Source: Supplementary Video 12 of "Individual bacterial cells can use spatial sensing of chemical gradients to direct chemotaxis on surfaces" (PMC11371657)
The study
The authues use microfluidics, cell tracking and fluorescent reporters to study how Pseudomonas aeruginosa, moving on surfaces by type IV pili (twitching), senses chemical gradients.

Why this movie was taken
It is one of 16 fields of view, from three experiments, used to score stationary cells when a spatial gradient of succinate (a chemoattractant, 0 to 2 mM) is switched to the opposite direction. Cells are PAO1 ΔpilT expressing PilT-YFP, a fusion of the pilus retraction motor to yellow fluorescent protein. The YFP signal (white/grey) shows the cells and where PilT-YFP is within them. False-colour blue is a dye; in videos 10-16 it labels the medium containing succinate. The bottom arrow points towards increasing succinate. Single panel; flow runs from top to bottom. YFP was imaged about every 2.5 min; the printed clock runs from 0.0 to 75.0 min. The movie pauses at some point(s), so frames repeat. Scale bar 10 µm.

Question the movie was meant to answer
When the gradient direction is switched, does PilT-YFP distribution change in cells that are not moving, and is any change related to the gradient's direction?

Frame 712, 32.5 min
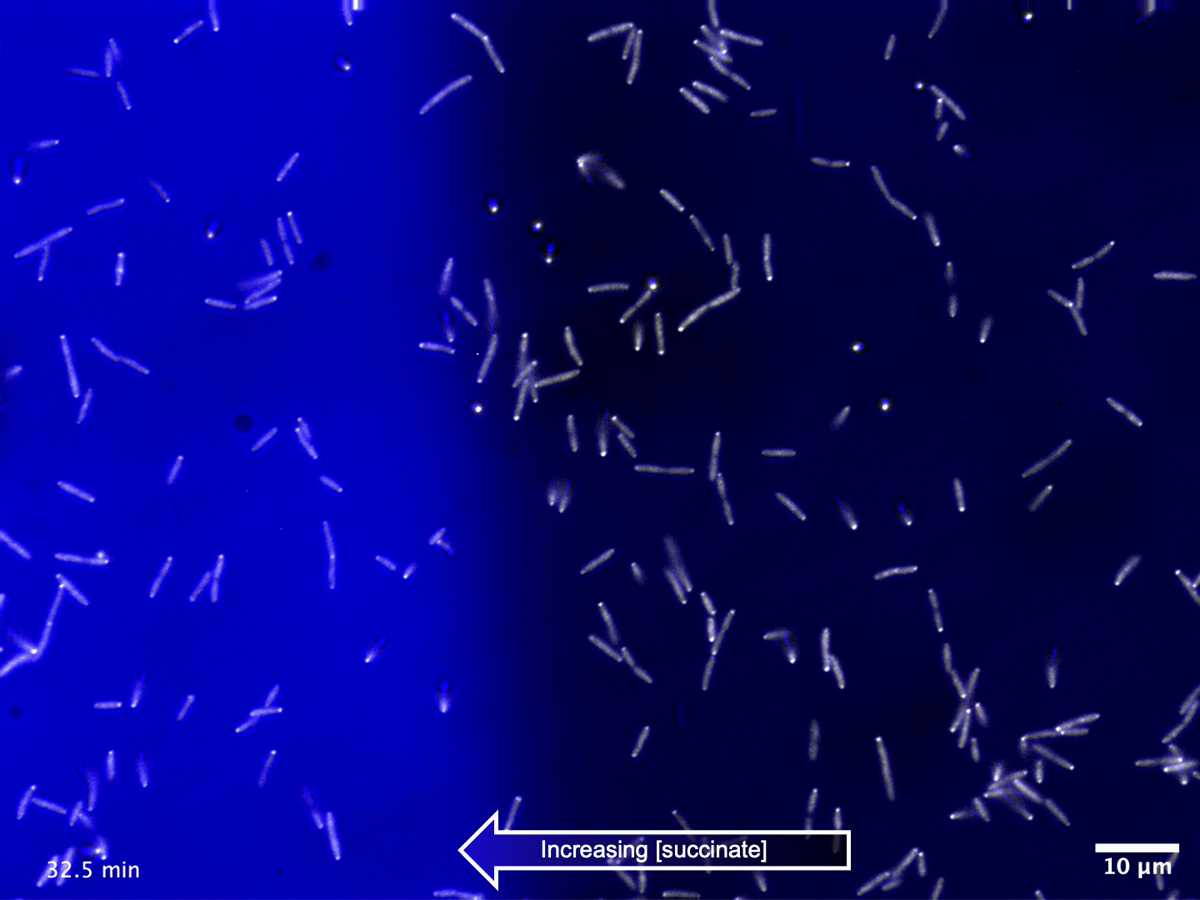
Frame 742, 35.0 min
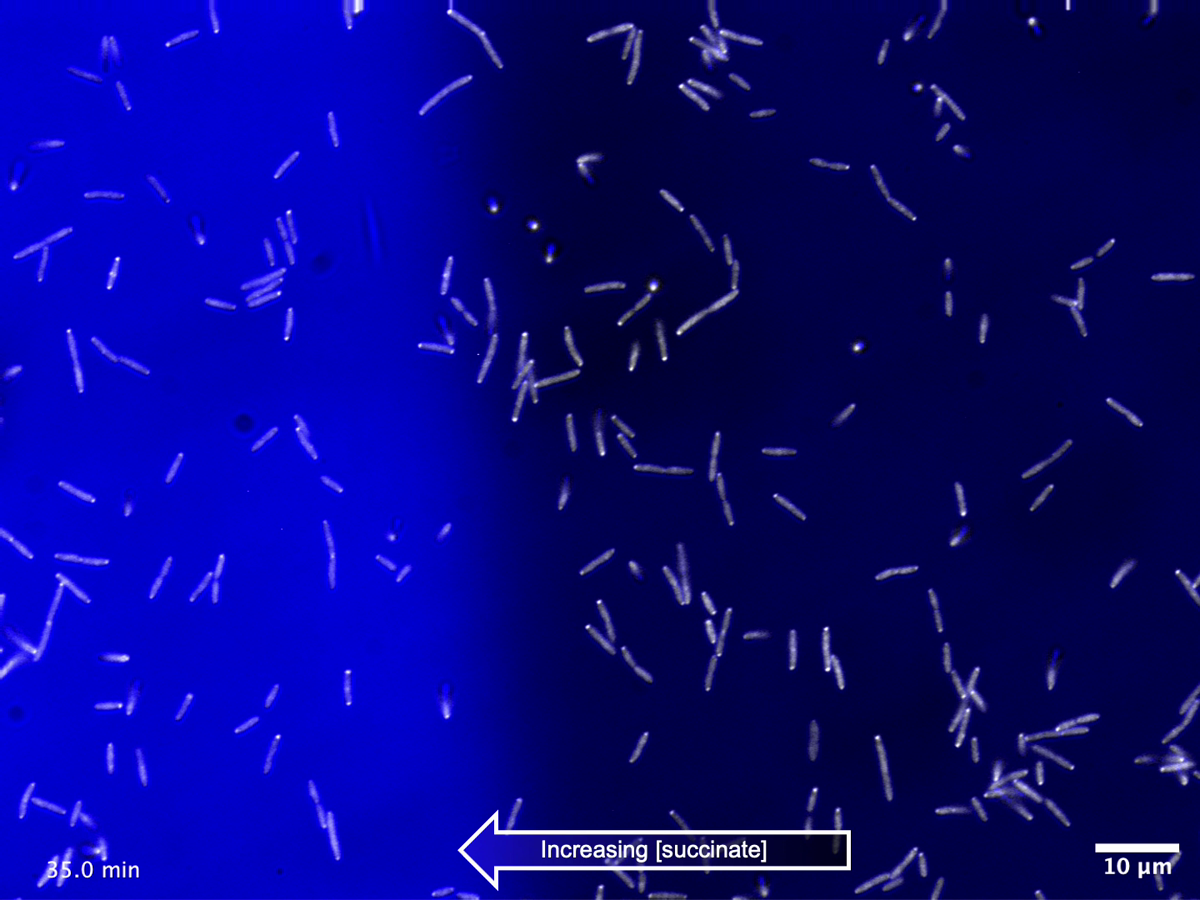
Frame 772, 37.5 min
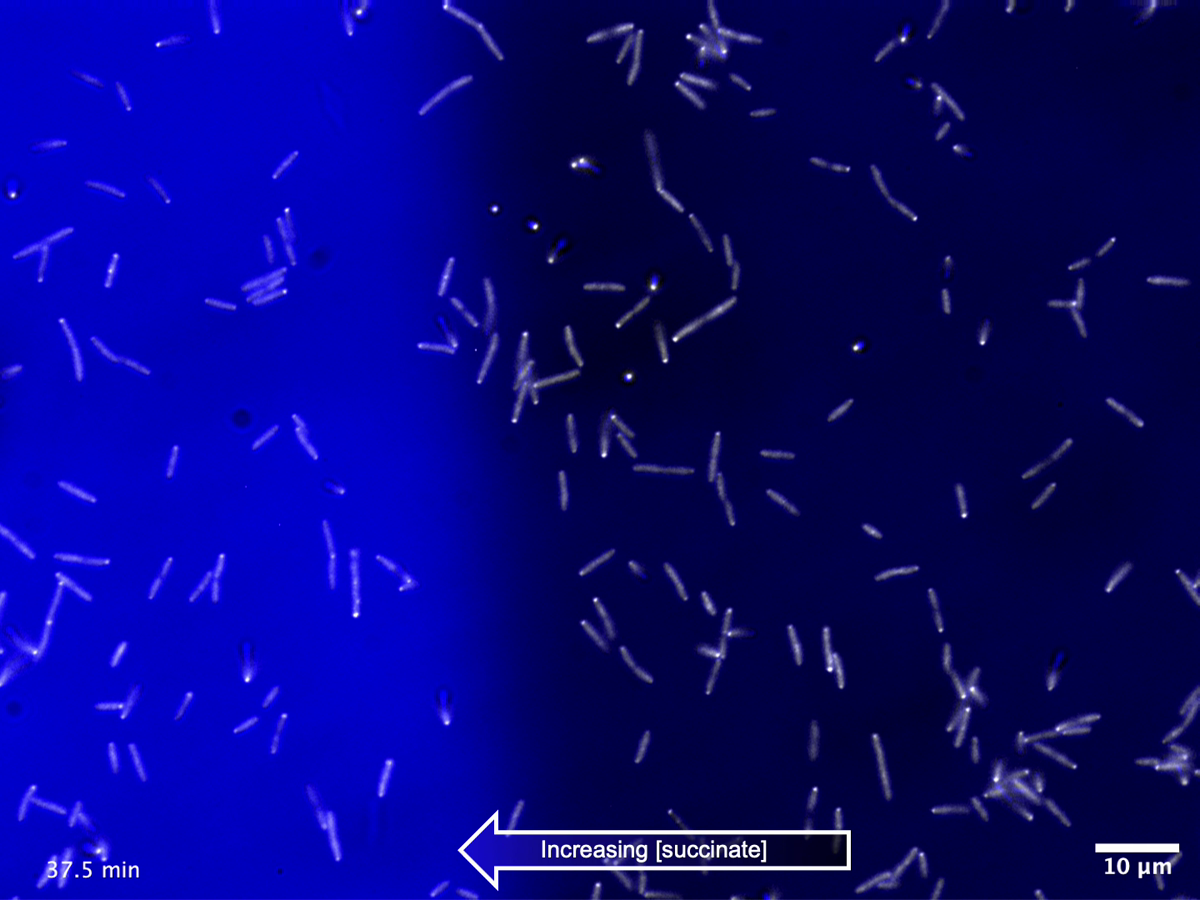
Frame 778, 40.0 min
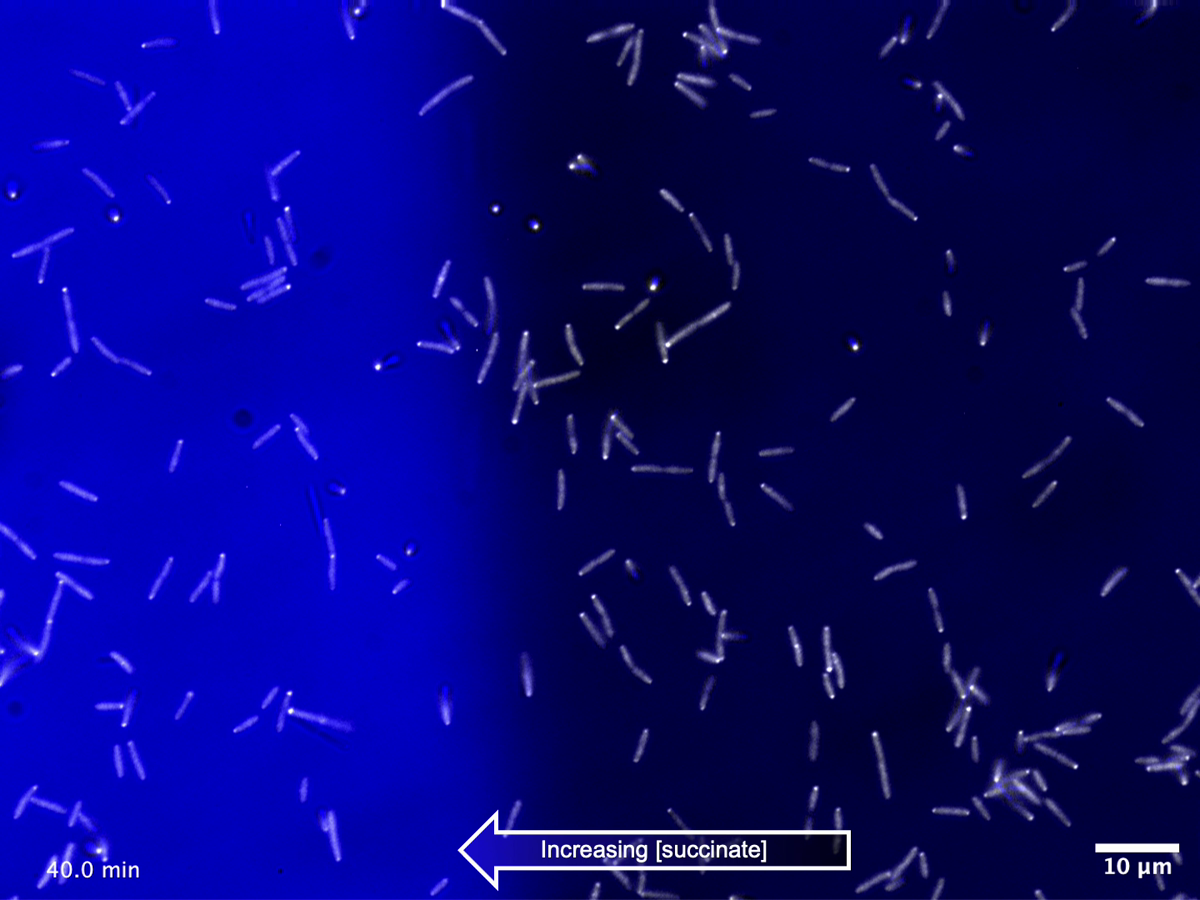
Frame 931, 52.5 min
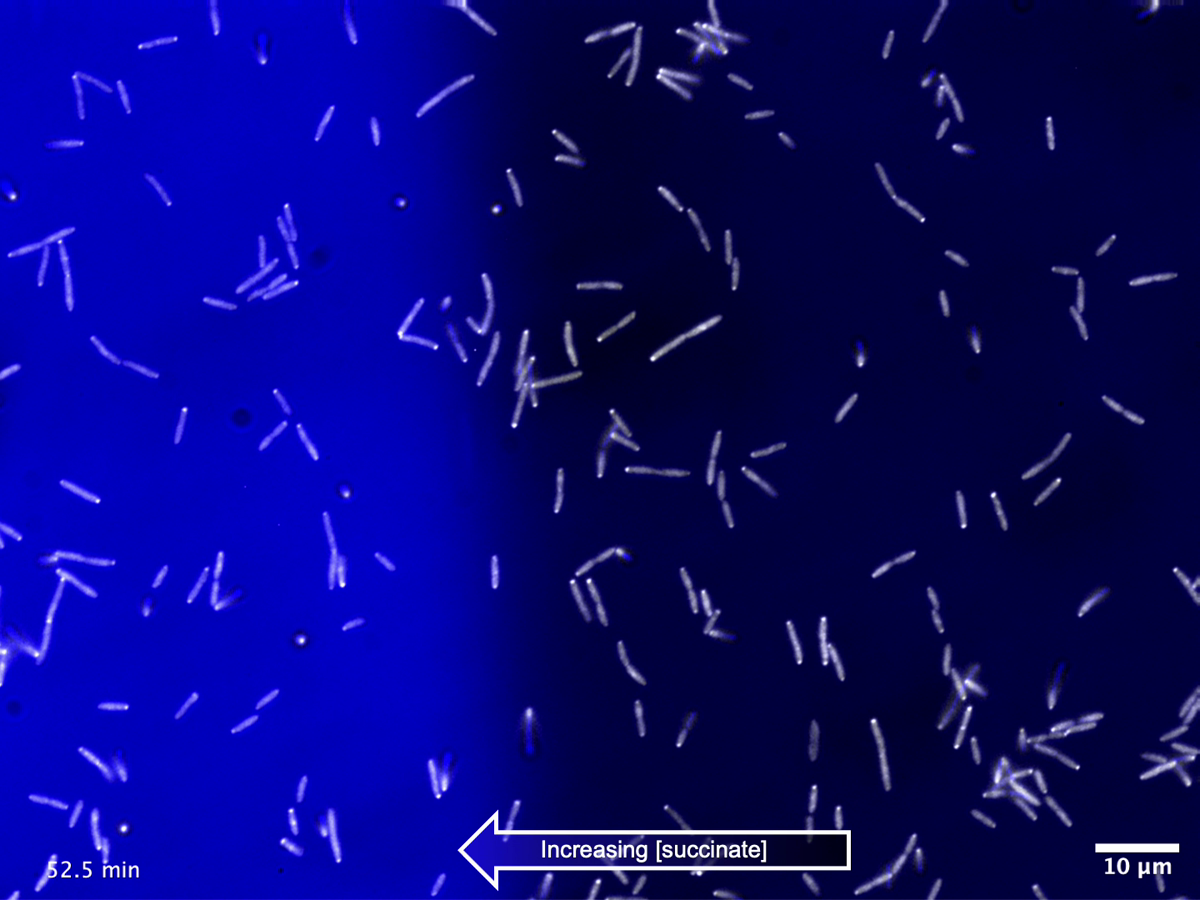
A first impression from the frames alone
Repolarisation follows the new gradient direction whether the cell's succinate rose or fell. Frames: cell 5 ended up near or in higher succinate and cell 12 in lower succinate, yet both shifted PilT-YFP to the succinate-facing pole before moving appreciably. The authors' marks also score cells 12 and 15, which lost succinate, as correct, while both incorrect cells gained it. Inference: a purely temporal rule such as 'reverse when succinate falls' does not predict the same directional outcome from opposite temporal changes. Only a few cells support this, and cell 5 had flickered between poles earlier.

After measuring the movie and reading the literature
Bacteria repolarise up-gradient, most clearly where succinate fell
After a food gradient was flipped, 35 of 39 marked stationary bacteria that lost food, but only 12 of 17 that gained it, shifted a pilus motor protein to the end now facing more food, which is already the central result of the source paper.

Twitching Pseudomonas aeruginosa gather the retraction motor PilT at the leading pole, so a bright pole shows which way a stationary cell is set. The first reader proposed that the new pole follows the new gradient direction whether a cell's succinate rose or fell, citing cells 5 and 12.

The test that would settle it, PilT-YFP under uniform steps up and down, is not in these movies. The paper's uniform controls measure reversal rate over a narrower concentration range.

The dye confirms that cell 5 gained and cell 12 lost succinate. Both reach the correct pole, but untidily. Cell 5 flickered before, favoured the wrong pole at 27.5 min, then the correct one, and later returned to the wrong one, with a neighbour touching it in between. Cell 12 favoured the wrong pole one frame before the correct one, and was moving one frame after. Two such cells cannot carry the inference; the paper's Fig. 3e shows similar repeated flips.

I counted the authors' marks in six of 16 movies: 35 of 39 correct where succinate fell, 12 of 17 where it rose (p=0.14). Without previously unipolar cells these become 30 of 34 and 6 of 11 (Fisher p=0.028; a small, post-hoc split).

I then measured unmarked isolated cells. Where succinate fell, near-stationary cells shifted toward the new source (p=0.0085 by site; 50 of 80 unipolar sites), in five of six movies; Video 1 went the other way, and with the movie as unit p=0.16. Where it rose, near-stationary cells did not clearly shift (p=0.083; p=0.62 away from the centreline) and still faced away (27 of 71). Including movers, the gain side lost its old bias in all six movies but ended without a bias to the new source (76 of 167). A pseudo-switch before the real one gave no change. Paired cells were too few and not significant.

So the loss side supports direction reading; the gain side, in these six movies, is equally compatible with loss of old polarity. A weaker response at high concentration, shown by the paper for moving cells, is a simple reason but untested here, as is the mechanism.

The paper already makes and plots the claim: 100:10 for falling and 39:12 for rising succinate, with examples and a split by prior polarity. A 2025 review (PMC12632253) restates it. What remains is to cross sign of change with prior polarity for all 171 events, which Supplementary Table 1 should allow. The paper's 39:12 is also about what flips from a 75% prior bias would give, but that null applies only to previously unipolar cells.

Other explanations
(1) Pure temporal rule (reverse when succinate falls): gives no direction to cells that were nonpolar or bipolar; loss side 30/34 correct argues against. Under 10%.
(2) On the gain side, relaxation from prior polarity: gain-side cells start facing the old source (163 of 218 unipolar tracks), so random flips of unipolar cells look correct. For: 6/11 marks without unipolar cells, population only reaching about zero. Against: paper's 39:12 gain side and its pooled nonpolar 45:8 and bipolar 57:11, though the joint split is not plotted. About 45% as the main gain-side cause.
(3) Response weakened at high concentration (paper's own view, Extended Data Fig. 9): compatible with (2) and with a weak true response. Not separable here.
(4) Front sweep, one pole meeting the change first: untested at 2.5-min frames. About 10%.
(5) Flicker plus selection of events by rule: can account for cells 5 and 12 alone; not for the unmarked loss-side cells, given the flat pseudo-switch. Scoring was manual by two authors; blinding was not seen in the Methods read.
(6) Dye, focus or flow artefact: dye-reversed Video 5 agrees (loss 11:0), dye-reversed Video 1 has few cells and its unmarked loss cells go the other way. Flow axis shows no consistent shift at the switch, with a small late offset of +0.022. About 5%.

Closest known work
PMC11371657 (opened, source): same claim, same cells, n=161 with assigned sign. Left over here: only the cross of temporal sign with prior polarity, in 6 of 16 fields, and the unmarked-cell measurement.
PMC12632253 (opened by keyword): 2025 review that restates the result and leaves open whether spatial sensing is the sole mechanism.
PMC9734745 (opened by keyword): twitching up antibiotic gradients by biased reversals; flipping that gradient stopped or detached cells, so no equivalent test.
PMC10519157 (search abstract only): PilG/PilH and polarisation in mechanotaxis; mechanical cue.

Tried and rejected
Paired tracking kept 67 cells: pooled change +0.021, p=0.085; loss and gain alone not significant; main gain side 1/5 up, Video 14 loss side 2/7 up. First segmentation failed on dim movies and was replaced. Time bins: in the main movie the loss side was still negative (-0.051) in the second to fourth frames after the switch and turned only later. Track means may count fragments of a cell twice, so were redone by site. Full-set gain side does shift (6/6 movies, p=0.031), but includes movers and ends near zero. 'Near-stationary' means up to 2.5 px along x between frames, not the authors' rule. Marker shapes were read by eye; one near-centre mark left out, and a few gain marks near the centreline may be 'not assignable' in the authors' table.

